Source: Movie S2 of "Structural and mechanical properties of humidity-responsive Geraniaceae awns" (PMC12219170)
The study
The authors compare the awns (the sterile extension of the mericarp, attached to the encapsulated seed) of Pelargonium appendiculatum and Erodium gruinum. These awns coil and uncoil with humidity without any metabolism. The study relates cell types, wall composition and stiffness to awn mechanics.

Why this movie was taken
To watch the tissue of a cut Pelargonium awn section when liquid water is added, under white-light microscopy. Sections in the study were 10 or 20 µm thick. In this species the paper describes an inner layer of large parenchyma-like cells with asymmetric wall thickenings (here the row of large, pale cells along the lower edge) and an outer layer of sclereid-like and/or fiber-like cells (the brown, compact band). No stain or fluorescent marker is stated for this movie. There is one panel; the scale bar label is not legible, and awn region, frame interval and playback speed are not given.

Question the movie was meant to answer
How, if at all, do the different cells and cell walls of the section respond to added water?

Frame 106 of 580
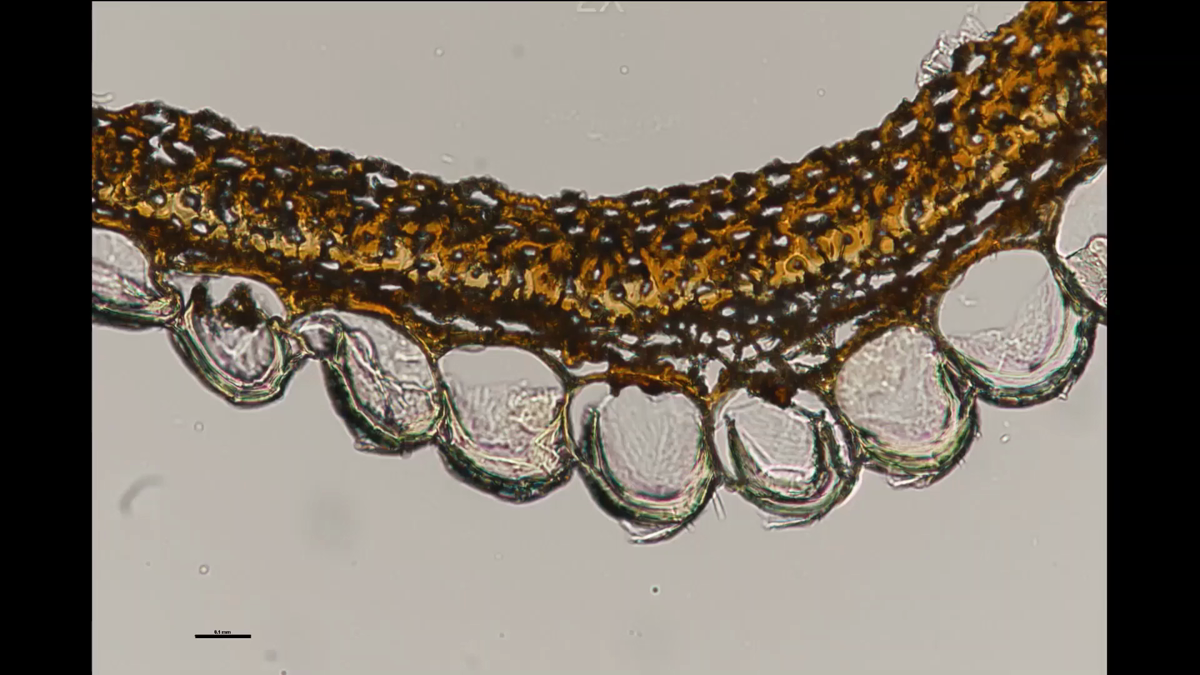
This Pelargonium awn is dead tissue that works as a humidity-driven motor: water enters cell-wall polymers between stiff cellulose microfibrils, the walls swell in directions set by the fibril arrangement, and layers that swell unequally make the awn coil when dry and uncoil when wet. No living protoplast or turgor is needed. The compact outer layer consists of small, thick-walled sclereid- or fiber-like cells with narrow lumina; their brown tint is natural, probably from lignin or other phenolics. Against it sits one row of large parenchyma-like cells whose walls are lopsided: thin toward the brown layer, but thickened and layered into a U-shaped cup on the free face. Adding water asks which of these walls swell, and whether the cells change shape or the whole section bends.

The section is probably still dry here. Dark, high-contrast edges line the outer cups and much of the brown band, as expected where air meets wall, although thickness and staining-like pigment also darken the band. Several large cells hold creased, film-like material, probably buckled wall or cell remnants, and two on one flank look pinched and distorted, while others remain round and open. Drying or sectioning could explain this; one frame cannot separate them.

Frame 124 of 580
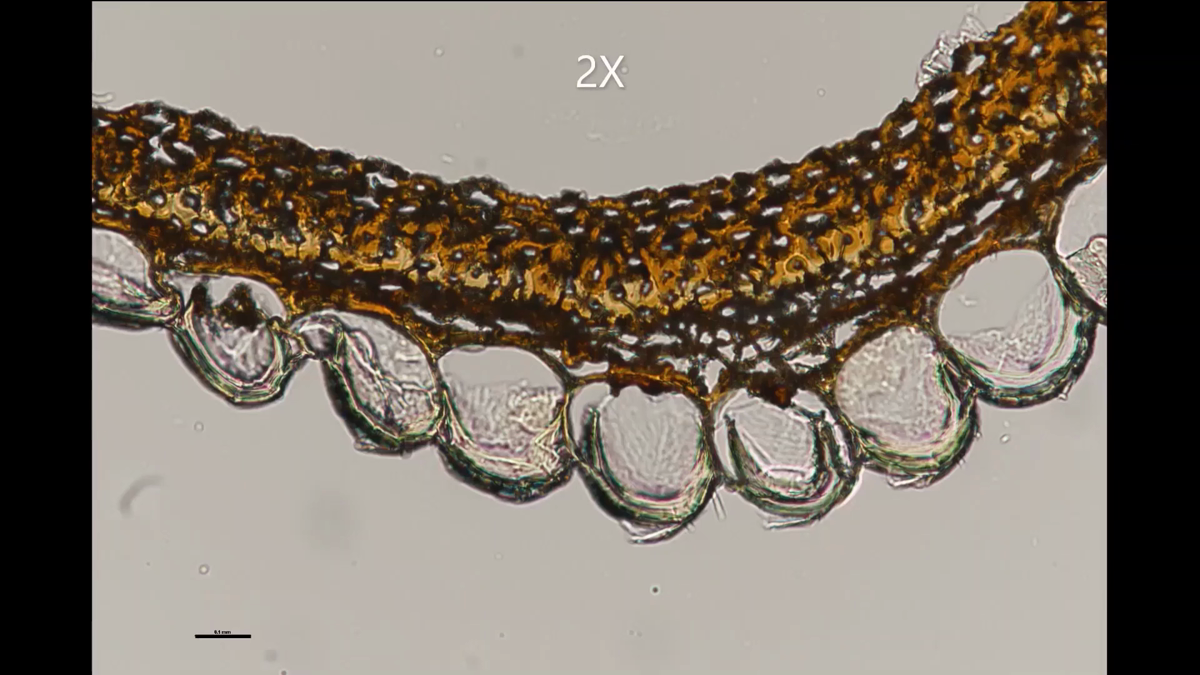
The awn section has not visibly moved. The large inner cells keep the same outlines, their cup-shaped thickenings keep the same depth and layering, and the film-like folds inside them stay creased. The pinched pair on the flank has not reopened, the brown layer holds its curve, and the dark, air-like edges remain.

Dead walls have no activity of their own, so without a change in water content there is nothing to drive them, and no liquid water is yet visible at the tissue. This stretch is a weak baseline, however: the frames are so nearly identical that a held picture behind the arriving "2X" caption would look the same. It shows the starting shape, but cannot show whether the distorted cells were slowly relaxing by themselves. The caption probably means double-speed playback, which would make later responses look faster than they were.

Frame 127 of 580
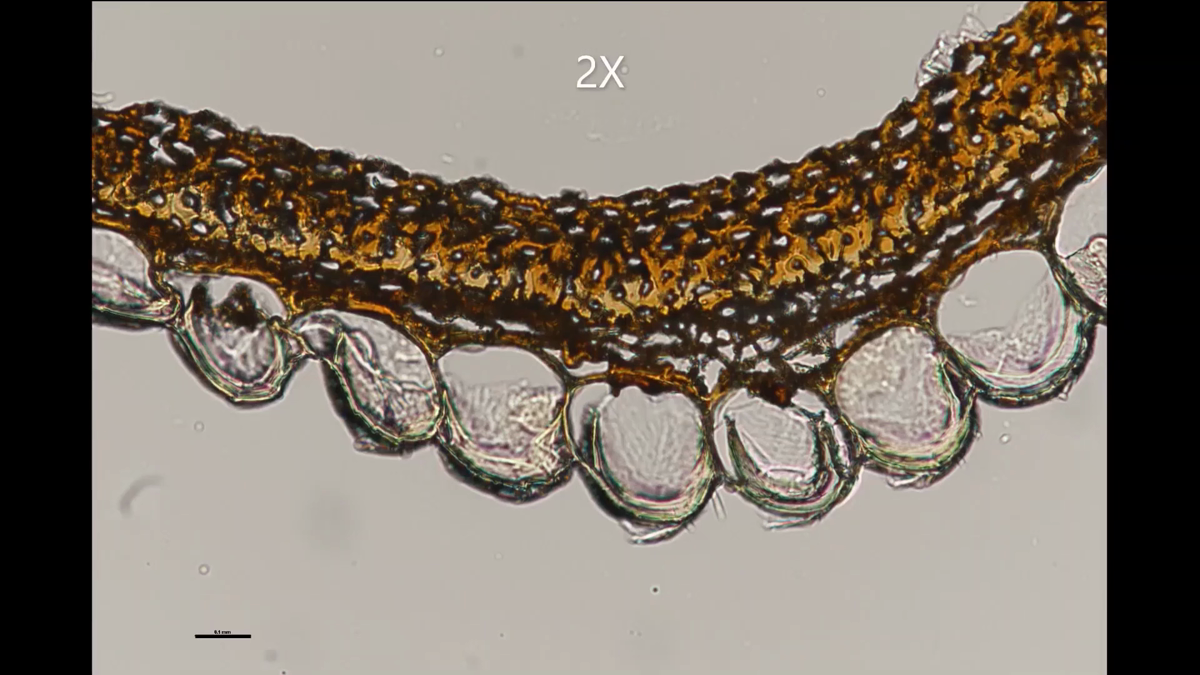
The awn section still shows no clear swelling response. Over these three frames the large inner cells keep their width and spacing, the distorted cells on the flank stay pinched, and the brown sclereid- or fiber-like layer keeps its curve. The thickened cups and the films inside the cells look slightly different in contrast, but their outlines do not shift with it, so a small focus or image change explains this better than water uptake.

One inner cell near the middle of the row offers a useful test. The arms of its layered, U-shaped thickening stand apart from the thinner side walls, leaving gaps that remain open here. The thickening may have shrunk away on drying, or cutting may have pulled it loose. If the cup wall swells strongly in water, those gaps could narrow or the arms could move. For now, the walls are probably still near their starting water content.

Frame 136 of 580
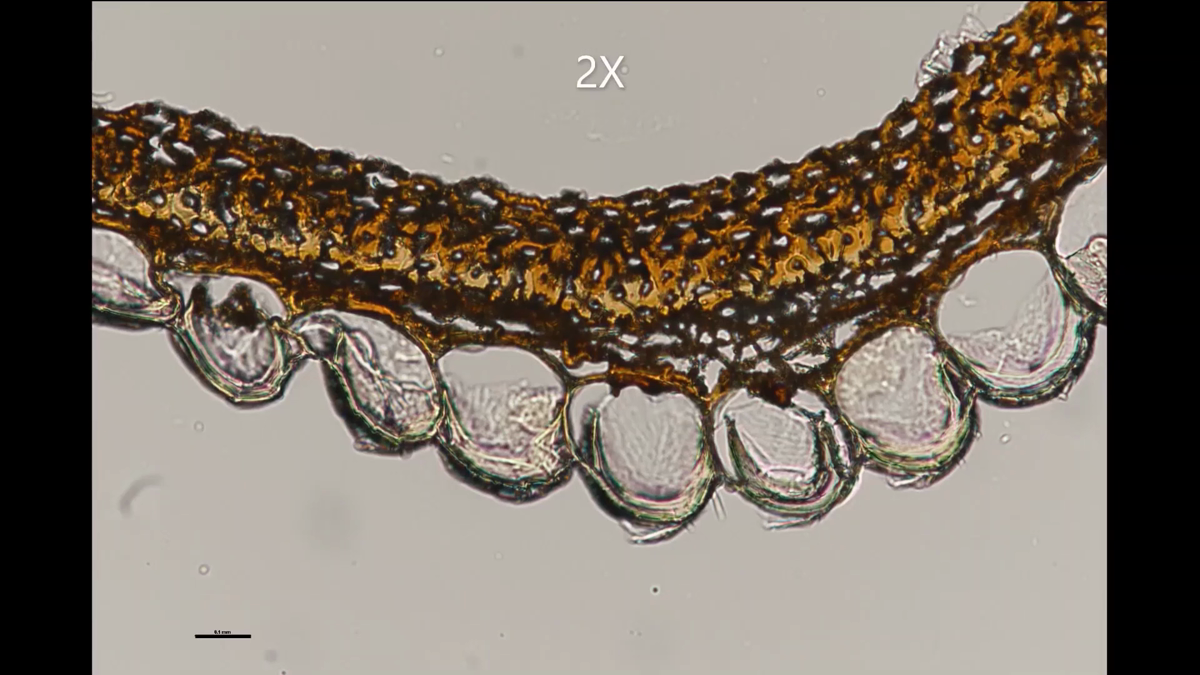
The awn section remains at rest. The gaps between the cup-shaped thickening and the thin side walls of the middle inner cell stay open, and its arms keep their position. The neighbouring cells keep their outlines and creased films, and the brown layer neither straightens nor bends further. What flickers in the wall layering is no larger than the difference between adjacent frames, so it is not swelling.

The dark edges around the cups are the better sign that water has not yet arrived, because liquid would match the walls optically and weaken them. Stillness alone says less. From the moisture diffusivity reported for the inner layer of this species' awn, about 2 × 10⁻¹¹ m² per second (PMC10037692), water would need roughly 4-17 s to cross a wall section 10-20 µm thick, and these nine frames may last less than that. A section held in place by the slide would also keep still.

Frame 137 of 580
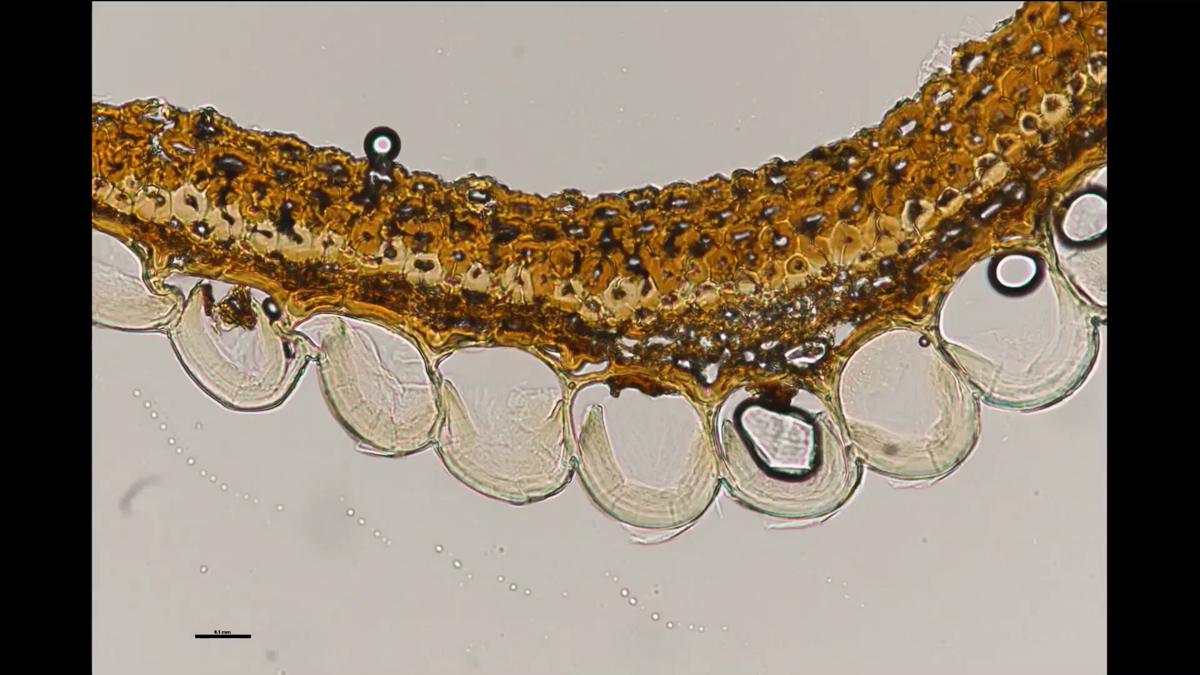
Liquid water has now reached the awn section, and the dead walls are wetting. Water replaces air in pores and lumina and matches the walls optically, so the dark edges vanish and single thick-walled cells become distinct in the brown layer. Air caught in several lumina and at the brown layer's surface remains as dark-rimmed bubbles, so the section was dry and much of the band's earlier darkness was air rather than pigment.

The inner cells' cups change most. Their creased layers become broad, smooth crescents, and the free arm of the middle cup looks about twice as wide, narrowing the gap beside it. The outer faces of the central cups hardly move, so the walls gain thickness mainly inward, and rounded lumina become angular. Short lines now cross the layers, perhaps where the inward-growing wall creases. On one flank the distorted cells bulge outward and narrow the notch between them. This fits water swelling the matrix between cellulose fibrils, though clearing exaggerates it by revealing hidden edges. The brown layer keeps its curve, its outer edge moving only a few percent of its thickness. The "2X" caption disappears at this same step, so an edit is possible and the swelling rate cannot be read.

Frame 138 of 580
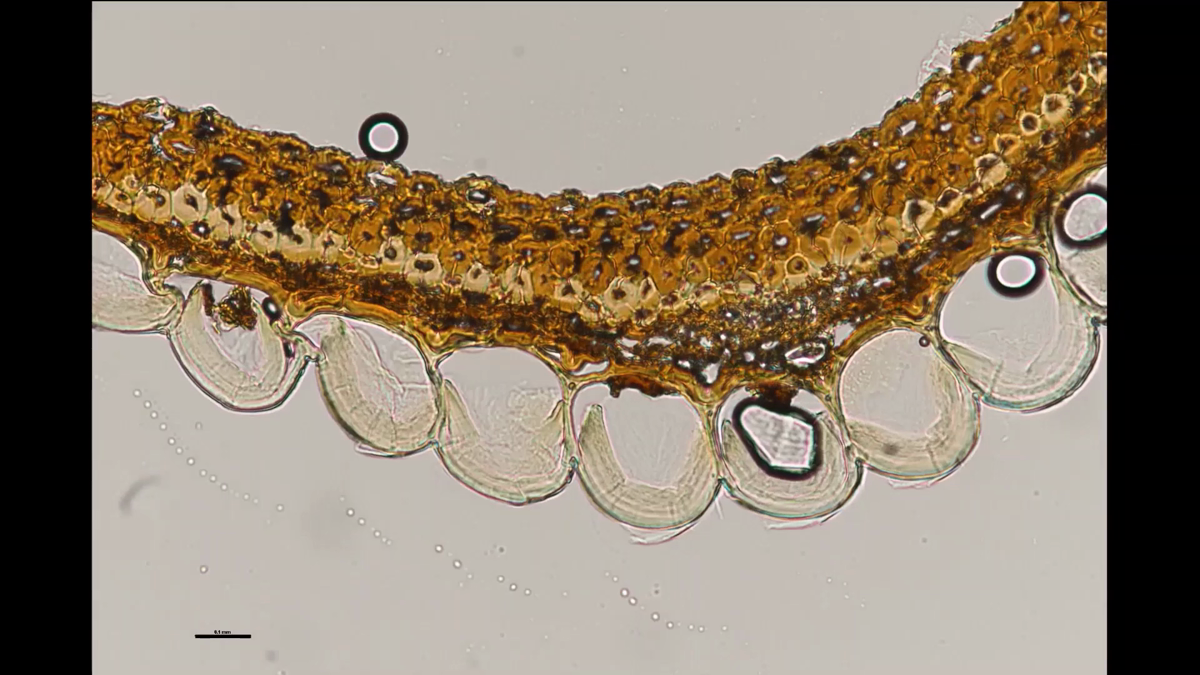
Water is still driving trapped air out of the brown sclereid- or fiber-like layer. At its outer surface, the dark pocket running a few cells deep clears to show wall and lumen structure, while the bubble attached above it grows by about a third in diameter and loses its dark stalk. Both changes fall in the same step, so the air probably moved from the tissue into the bubble. Capillarity explains this: water wets the walls of narrow spaces and pushes air into a larger bubble, where surface tension compresses it less. The path could be cut-open lumina, pits or a gap between section and glass.

Filling is uneven, as many other lumina in the band stay dark and the bubbles in the large inner cells have not moved. The cups meanwhile keep swelling a little: in the middle cell and in the rounded cell beyond the air-filled one, the wall grows about 4-6% thicker as its lumen edge moves inward. The brown layer keeps its curve.

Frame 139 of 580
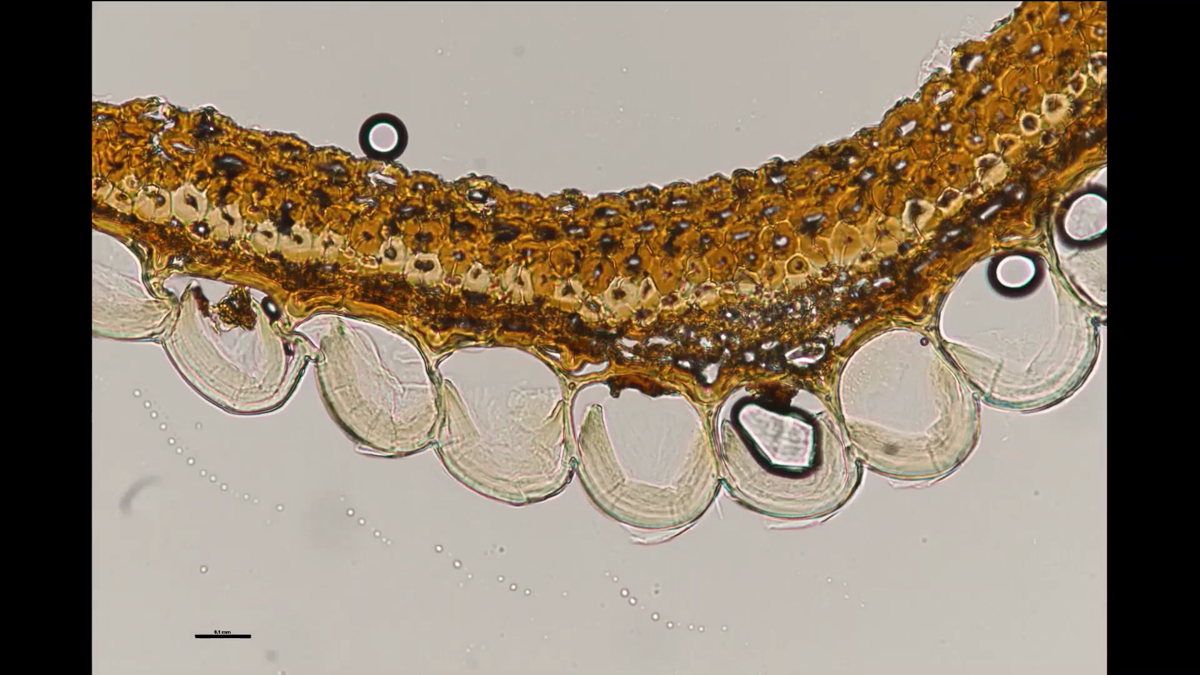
The wet inner cells are still swelling as water enters their dead walls, and on one flank the swelling changes the cell's shape. In the distorted cell that holds brown fragments, the outer arm of the U-shaped cup thickens by nearly a tenth and swings away from the other arm, carrying its fragment along. The opposite arm and the small bubbles beside it stay put, so this is a change of cell shape rather than a drift of the section. The junction with the next cell outward moves with the arm, and that neighbour's free face bulges further from the brown layer.

The middle cup and that of the rounded cell also thicken, by about 4%, but inward: their lumen edges advance while their free faces stay almost fixed. Swelling therefore runs along the row, whereas only the flank cells move outward, perhaps because drying strain or a looser attachment lets them. The sclereid- or fiber-like layer does not move. Air clears from it more slowly than before, but has not stopped.

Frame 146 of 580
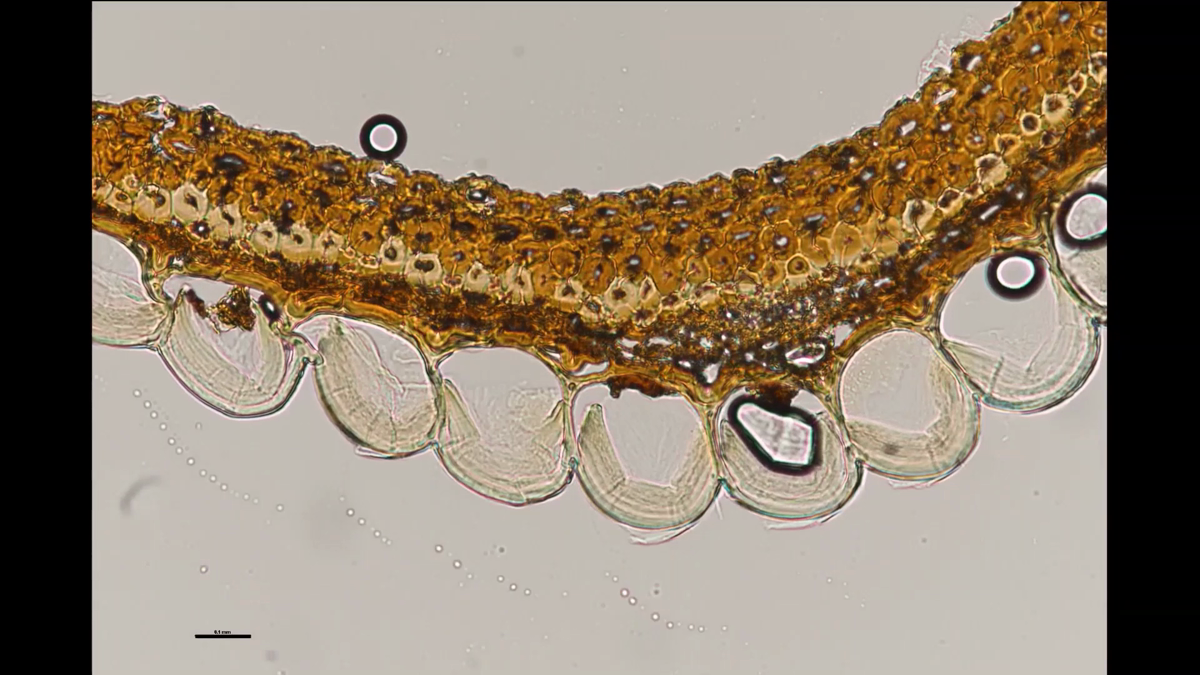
Swelling continues in the wet inner row while water removes the smallest pockets of trapped air. The middle cup thickens by about 4% and that of the rounded cell by about 5%, with their lumen edges moving inward and their outer faces nearly still. On the flank, the outer arm of the cup holding brown fragments thickens by about 9% and moves away from the nearly fixed inner arm, and its free face bulges slightly farther from the brown layer, as does its neighbour's. Thickening in several cells at once favours wall swelling as the main cause, although released drying strain may add to the flank's movement.

In the rounded cell, a tiny bubble near the brown layer shrinks step by step and is gone about halfway through. The small dark pocket between the flank cup and its side wall also disappears. Surface tension probably raised the gas pressure in the bubble enough to drive its air into solution, while the side pocket may instead have been squeezed out. The larger bubbles keep nearly their size, as expected from their gentler curvature. More lumina in the sclereid- or fiber-like layer lose their dark centres, but the layer keeps its curve.

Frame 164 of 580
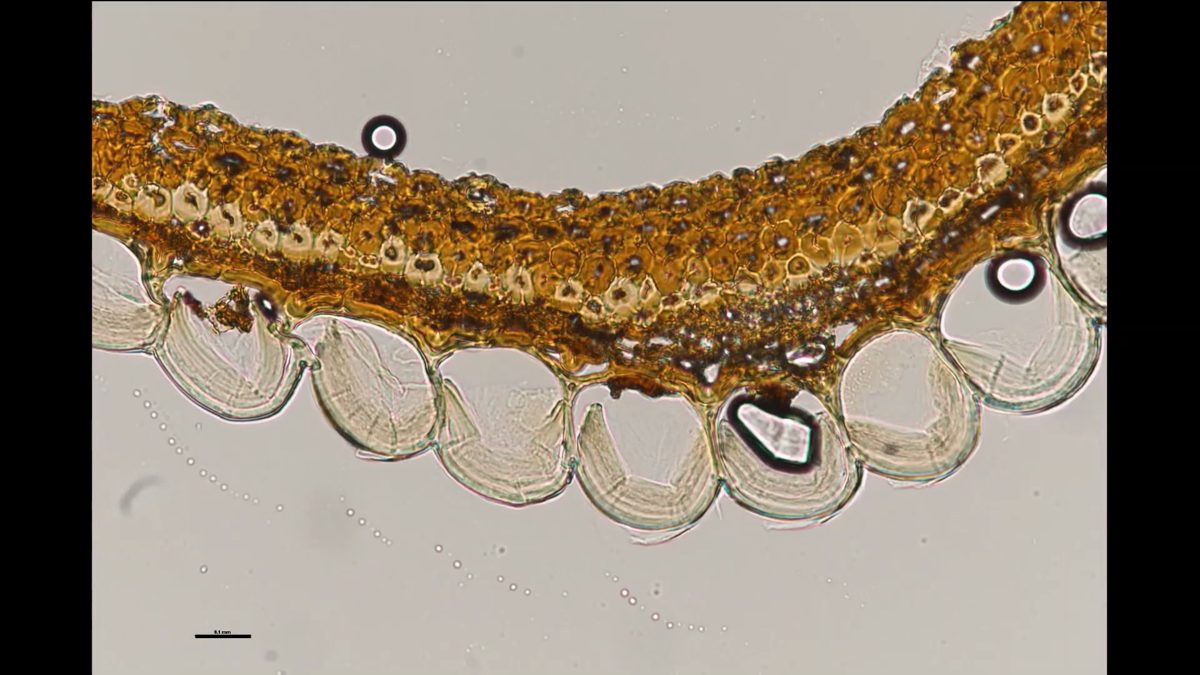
The inner cups are still swelling, but more slowly, as expected if these dead walls are nearing equilibrium with the water. The middle cup and that of the rounded cell thicken by another 4-5%, again by growth into the lumen, over more than twice as many frames as the last interval. In the middle cup the layer lines nearer the free face hardly shift, so most of the gain lies in the innermost layer, next to the lumen. In the flank cell that holds brown fragments, layers spread apart through much of the outer arm, which thickens by about 8%, and the lumen narrows to a V. Its free face creeps outward by about 3% of the cell's width, and the neighbours on both sides bulge slightly in the same direction.

The angular gas pocket loses about an eighth of its bright core as the cup around it swells, so the wall may be pressing on it. The bubble on the outer surface shrinks by 3-4% in diameter, probably as its air dissolves. Lumina in the sclereid- or fiber-like layer go on filling, though many stay dark, and that layer keeps its curve.

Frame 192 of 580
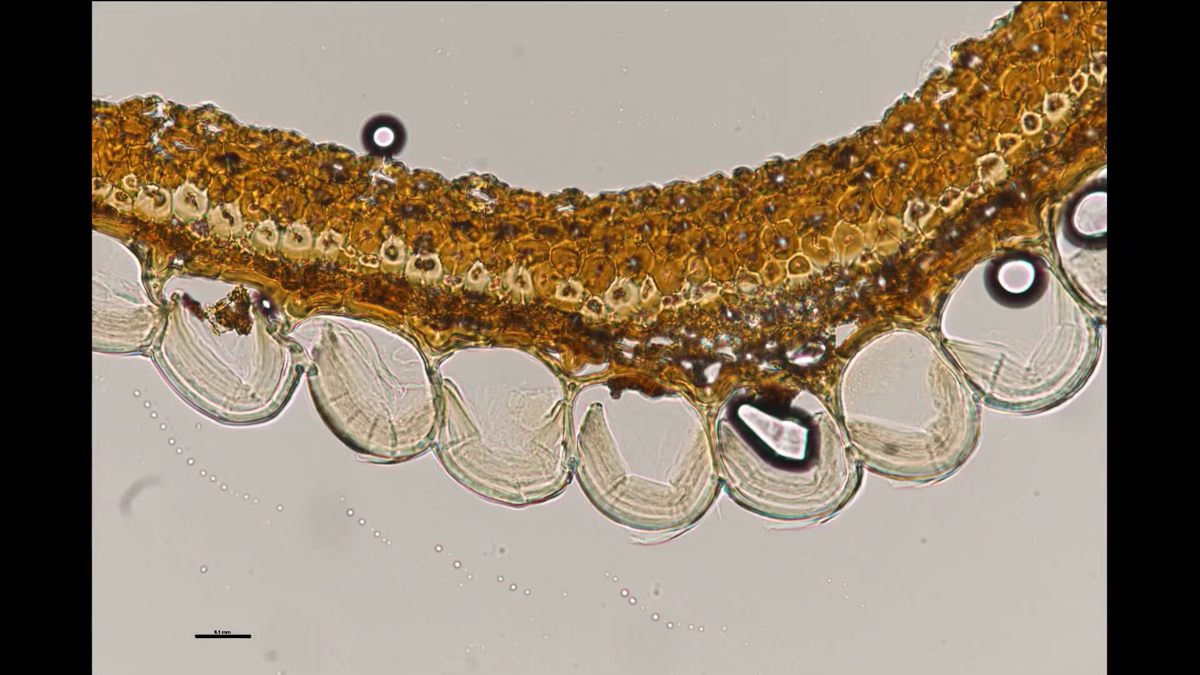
The awn's inner row is still settling, now close to rest. The middle and rounded cells' cups thicken by another 3% into their lumina, and the outer arm of the cup holding brown fragments by about 5%. That cell's free face creeps outward by about 3% of its width, and its inward neighbour follows by nearly as much. This took half again as many frames as the previous interval, so the decline continues. It suggests that the dead walls are approaching a new equilibrium in water. The gap beside the middle cup is still open near the brown layer, so swelling does not close it fully and it may be partly a cut or detachment.

Water goes on replacing air in the sclereid- or fiber-like layer. Several dark lumina clear and the dark area falls by about a quarter, although a slow focus change may add to this. The layer keeps its curve. The large angular pocket loses about a sixth of its bright core, and the small bubble beside the fragments loses some of its dark rim. Swelling walls pressing on the gas, or gas dissolving, could do either.

